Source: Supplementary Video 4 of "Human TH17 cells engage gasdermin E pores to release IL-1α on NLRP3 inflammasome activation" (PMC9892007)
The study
The authors examine IL-1α in human TH17 cells isolated from blood, and test whether this cytokine affects how human monocytes handle the fungus Candida albicans.

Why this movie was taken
It is the recombinant IL-1α condition in a set of four; the others use medium only, TH17 cell supernatant, or supernatant depleted of IL-1α. Human CD14+ blood monocytes (bright-field, grey, unlabelled) were kept for 18 h with recombinant IL-1α, then heat-killed, FITC-labelled C. albicans yeast (green) was added. Green reports the FITC label on the yeast, not yeast viability. Live imaging at 37 °C, 5% CO2, 10× objective (NA 0.35). The frame shows four joined panels, probably the four fields imaged per well. No clock or scale bar is visible in the frames supplied. The text states 5 h at 10-min intervals, but the file has 111 frames, more than that would give, so the real frame interval is unsure.

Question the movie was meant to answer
After monocytes are pre-treated with IL-1α, what happens to the labelled yeast and to the monocytes over time?

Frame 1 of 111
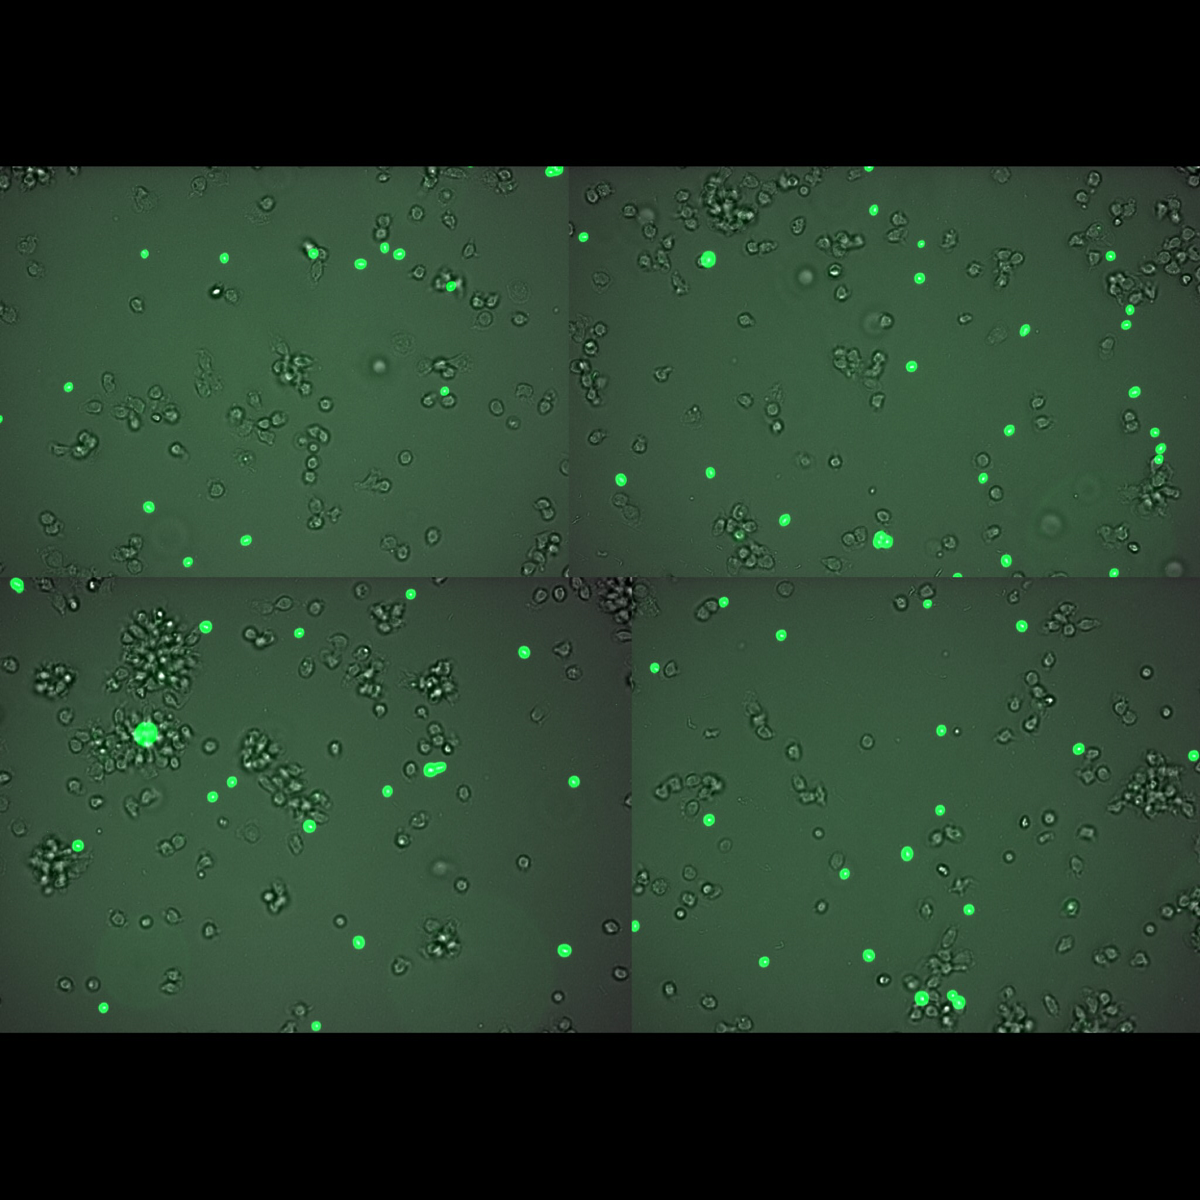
Human blood monocytes, after 18 h with recombinant IL-1α, have just met prey that cannot grow, form hyphae or move. Any yeast transport must therefore come from the monocytes or from drift. IL-1α normally signals through IL-1R1 and MyD88 to NF-κB, and the experiment asks whether this priming changes how monocytes find, bind and engulf Candida. In other work, heat killing exposes β-glucan in the yeast wall, which Dectin-1 recognises to drive actin-based phagocytosis through Syk; human serum, if present, would add complement opsonins. FITC marks the yeast wall and dims in acid, so later fading could mean phagosome acidification, but also degradation or bleaching.

At this point capture has barely begun. Most yeast lie singly or as small clumps in open space between monocytes, while a few touch cells and one large clump already sits within a monocyte cluster. At this resolution, contact cannot be told from uptake. The monocytes are alone and rounded, elongated with short protrusions, or gathered in rosette-like aggregates. Many aggregates contain no yeast, so they probably formed during the pre-culture through cell–cell adhesion; whether IL-1α promoted this needs the medium-only movie.

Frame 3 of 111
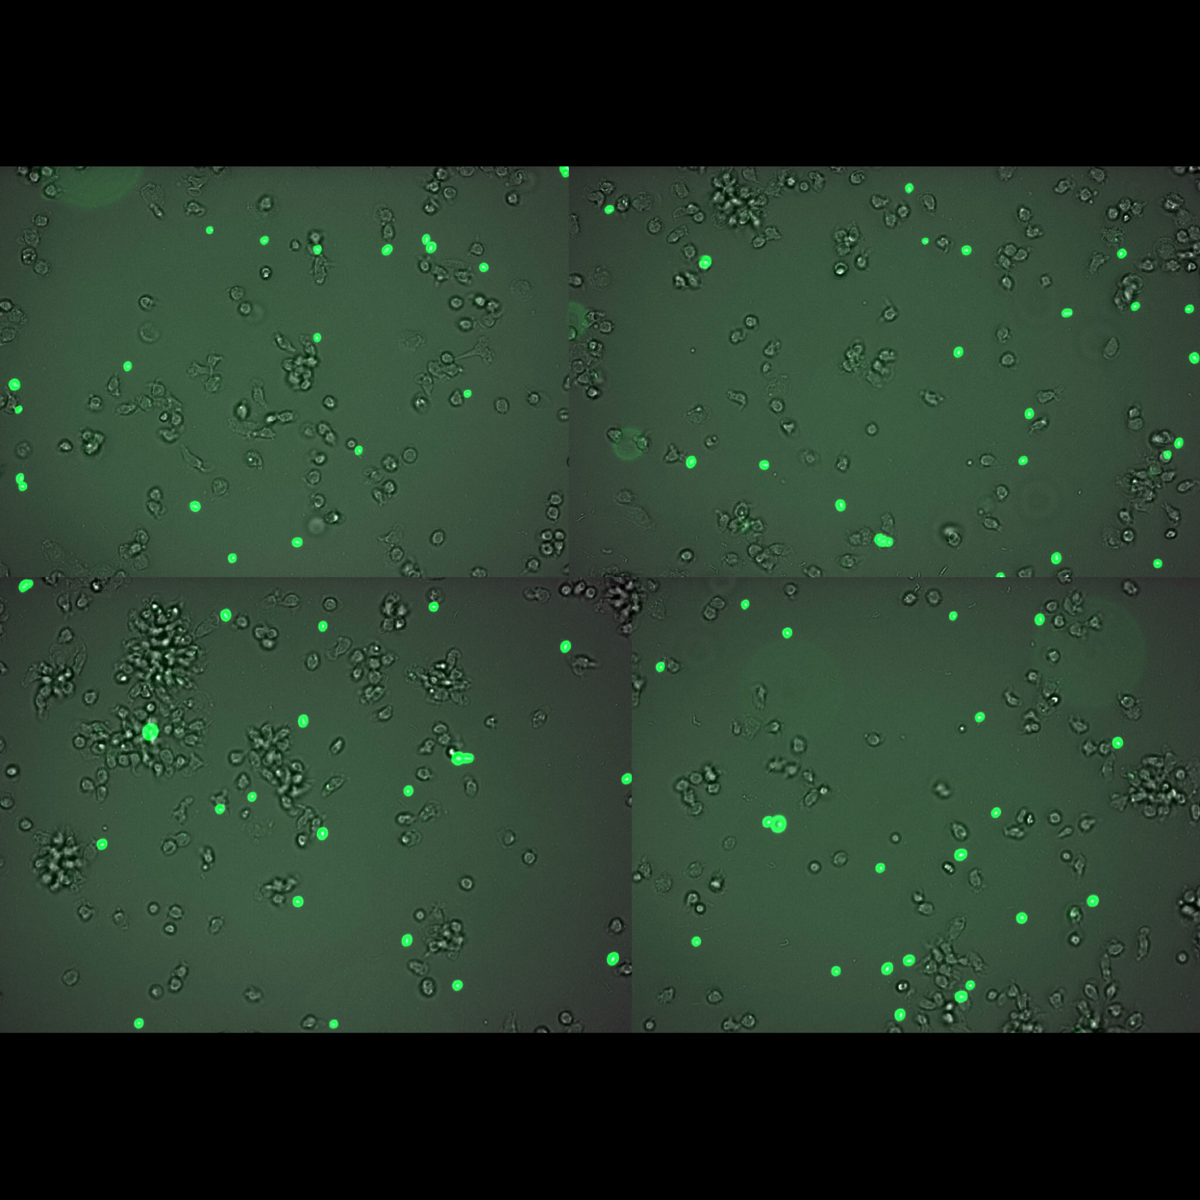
Most yeast are still passive cargo: across all four fields, free yeast shift in largely the same direction while the large monocyte aggregates stay nearly in place. That shared motion fits medium flow carrying loosely settled cells, rather than monocytes hauling prey or drawing it in. Large, faint, out-of-focus FITC discs now appear in several fields, probably yeast still sinking, so new arrivals need not mean recruitment.

The drift works as a crude adhesion test. A yeast beside one large aggregate has moved clear of it, so that early contact was not firm binding. By contrast, the clump in the neighbouring rosette and one yeast on a small monocyte group hold their positions, consistent with capture, though not proof of engulfment. The rosette's clump looks more compact, which could reflect packing, loss of yeast or refocusing.

Single monocytes meanwhile change shape and shift independently, some stretching out long processes. This is active actin-based crawling and probing, with no clear direction toward yeast yet.

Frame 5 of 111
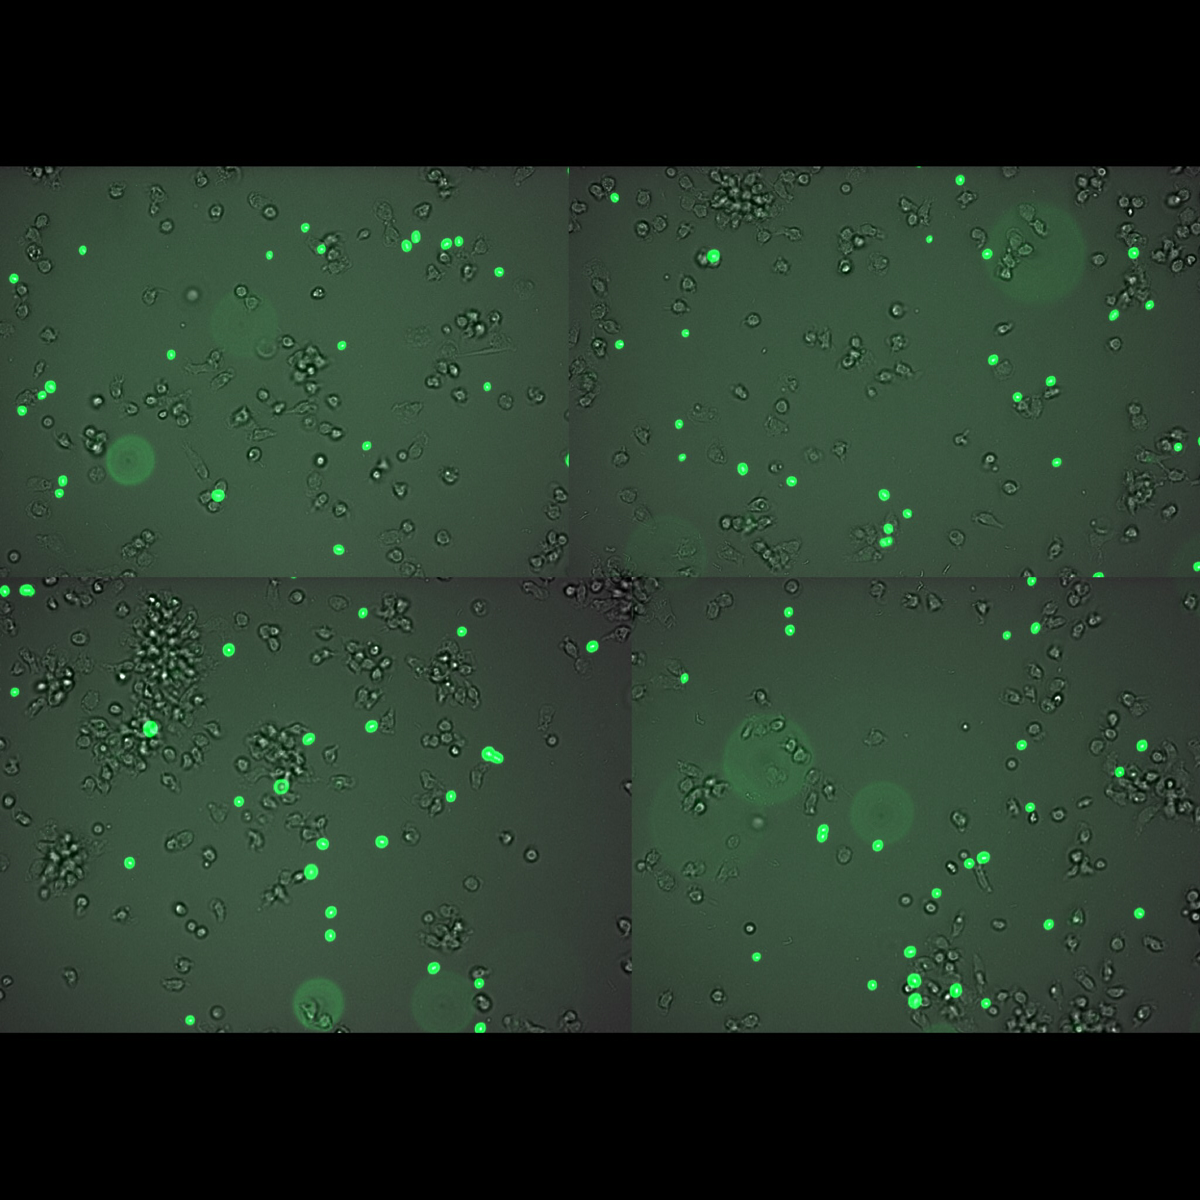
Monocytes are beginning to hold a few yeast against the drift, although most prey is still free. While unattached yeast and a loose pair slide several cell widths in the shared direction, the small monocyte group keeps its yeast. The large rosette keeps only part of its clump: its FITC area is now about 40% of that at frame 1, so yeast were probably shed, packed or moved out of focus. In another field, a monocyte now sits against a yeast that has barely moved, fitting crawling, contact and receptor-mediated binding, but not showing engulfment. One yeast has also reached the rim of a large aggregate and stayed.

Contact still often fails: a yeast skirts another aggregate and moves on, and a doublet leaves the monocyte it was touching. Broad FITC discs appear and give way to nearly focused yeast, supporting continued settling rather than recruitment.

The aggregates are themselves dynamic. An elongated one has drawn into a rounder rosette, probably through cell crawling and cell–cell adhesion, with no yeast at its centre to explain the compaction. Widespread FITC loss is not evident.

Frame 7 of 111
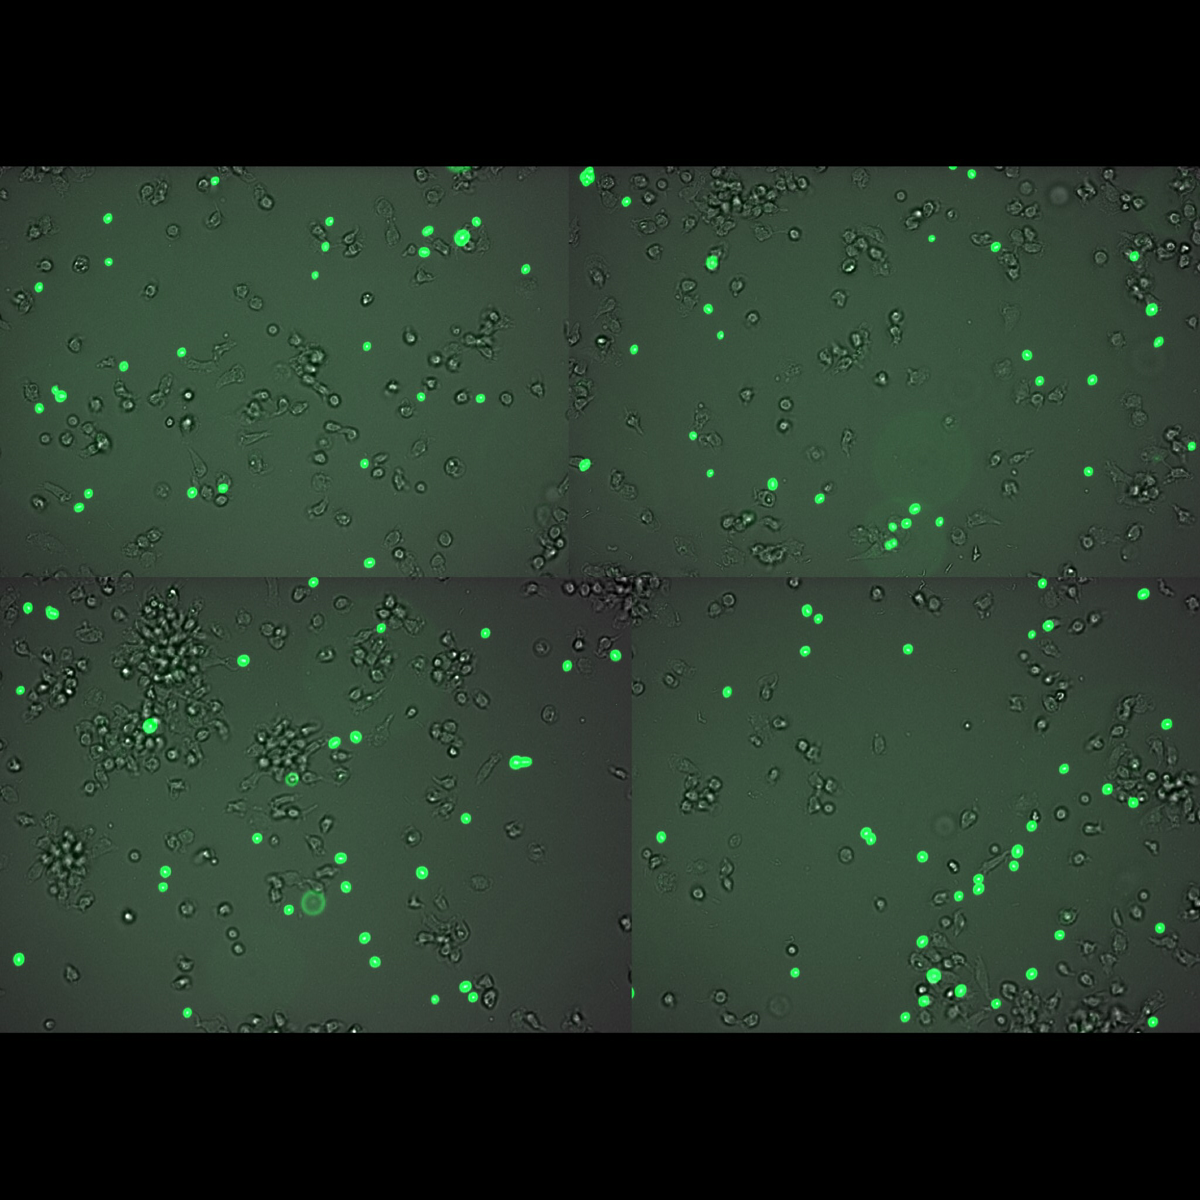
Prey capture is still sparse: monocytes hold a small, growing set of yeast while most prey drifts on. The large rosette keeps its clump, the small monocyte group keeps its yeast, and a doublet beside elongated monocytes stays put as two neighbouring free yeast slide past. In another field, a newly arrived yeast has stayed near a long monocyte process, as expected if a chance encounter became receptor-mediated binding.

Rim contact remains reversible. One yeast at a large aggregate has slid clear, while another on the same aggregate remains and looks dimmer. That could be early acidification of a phagosome, but its ring-like look makes defocus at least as likely. Holding still is also imperfect evidence of capture, because a yeast with no obvious monocyte touching it barely moves and may be stuck to the dish.

Some smaller rosettes have loosened, with cells spreading apart, so aggregation is reversible and still shows no clear link to yeast.

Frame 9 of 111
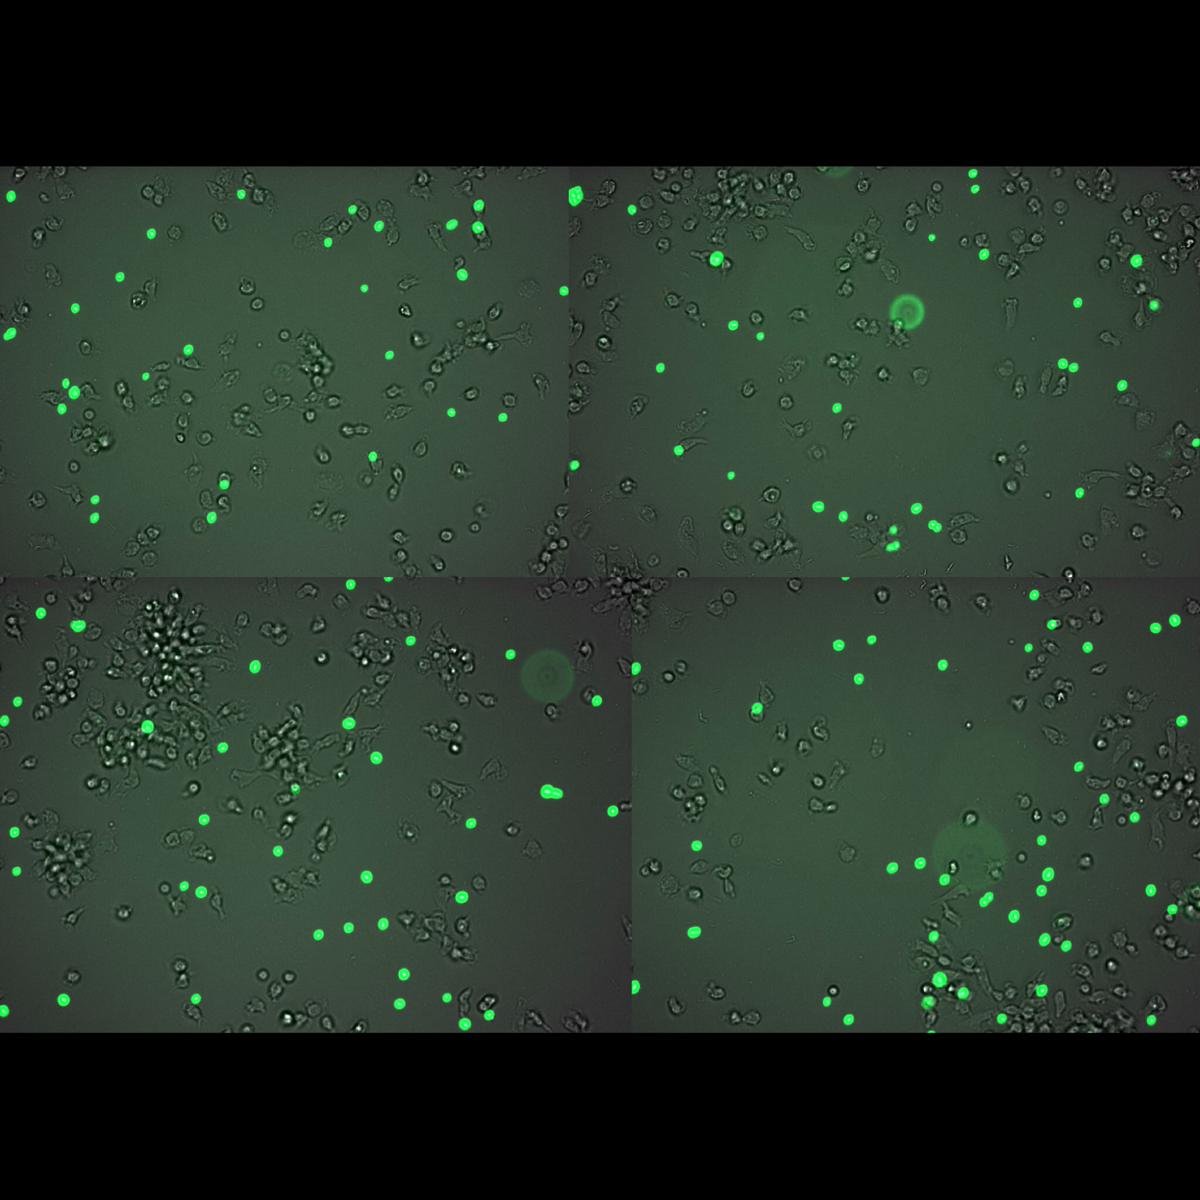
Yeast are still landing faster than monocytes take hold of them. About 135 are now in focus, nearly twice the number at frame 1, and the share lying beside a cell (38%) is no higher than random placement would give (42%), so capture is so far a matter of single cells. Beside spread monocytes in one field, a doublet and a single yeast hold their places while neighbouring free yeast move on. In another field, a drifting yeast first touches a monocyte and then overlaps a small monocyte pair, probably an early binding event. Its approach was largely passive, so it gives no evidence of chemotaxis.

Yeast–yeast contacts are weak: one free doublet separates while other singles pair up, so changing clump size alone cannot measure uptake. The yeast noted near a long monocyte process has shifted, so that contact was less stable than it seemed.

The dim yeast at the large aggregate's rim stays there as a smaller, weaker spot. Partial enclosure or acid quenching would fit, but defocus or masking by cells could too. That aggregate has meanwhile loosened, with monocytes extending processes outward, consistent with actin-driven remodelling of cell–cell contacts.

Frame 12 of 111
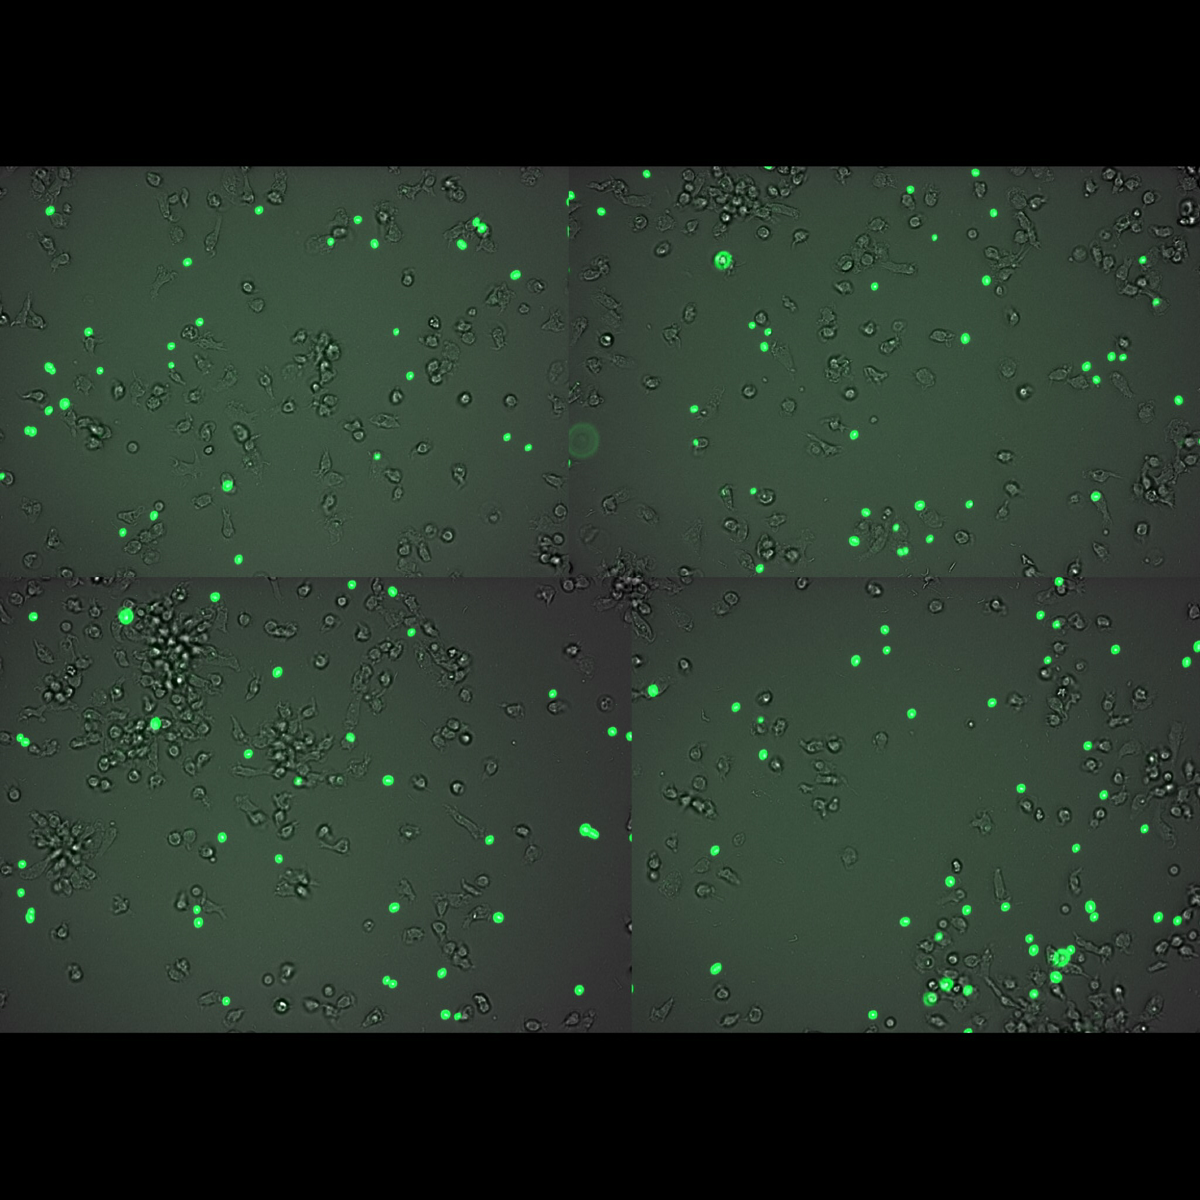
Monocytes are building a stable foothold on the prey, mainly where they are crowded. In the dense group at the edge of one field, several yeast hold their places for the whole interval while free yeast pass. Beside it, passing yeast have gathered into a brighter clump among the monocytes. This fits passive delivery followed by adhesion to monocytes or to other yeast, but neither engulfment nor attraction is shown. The yeast that reached the small monocyte pair also stays, though its signal is smaller; partial enclosure, defocus or loss of an overlapping yeast would all fit.

Some yeast in cell-free space have now nearly stopped too, probably through settling and sticking to the dish, so immobility alone is weaker evidence of capture.

The dim yeast at the large aggregate's rim now looks brighter again, which favours defocus or masking over the acid quenching considered earlier. Rosettes keep spreading and reshaping, and widespread FITC loss remains absent.

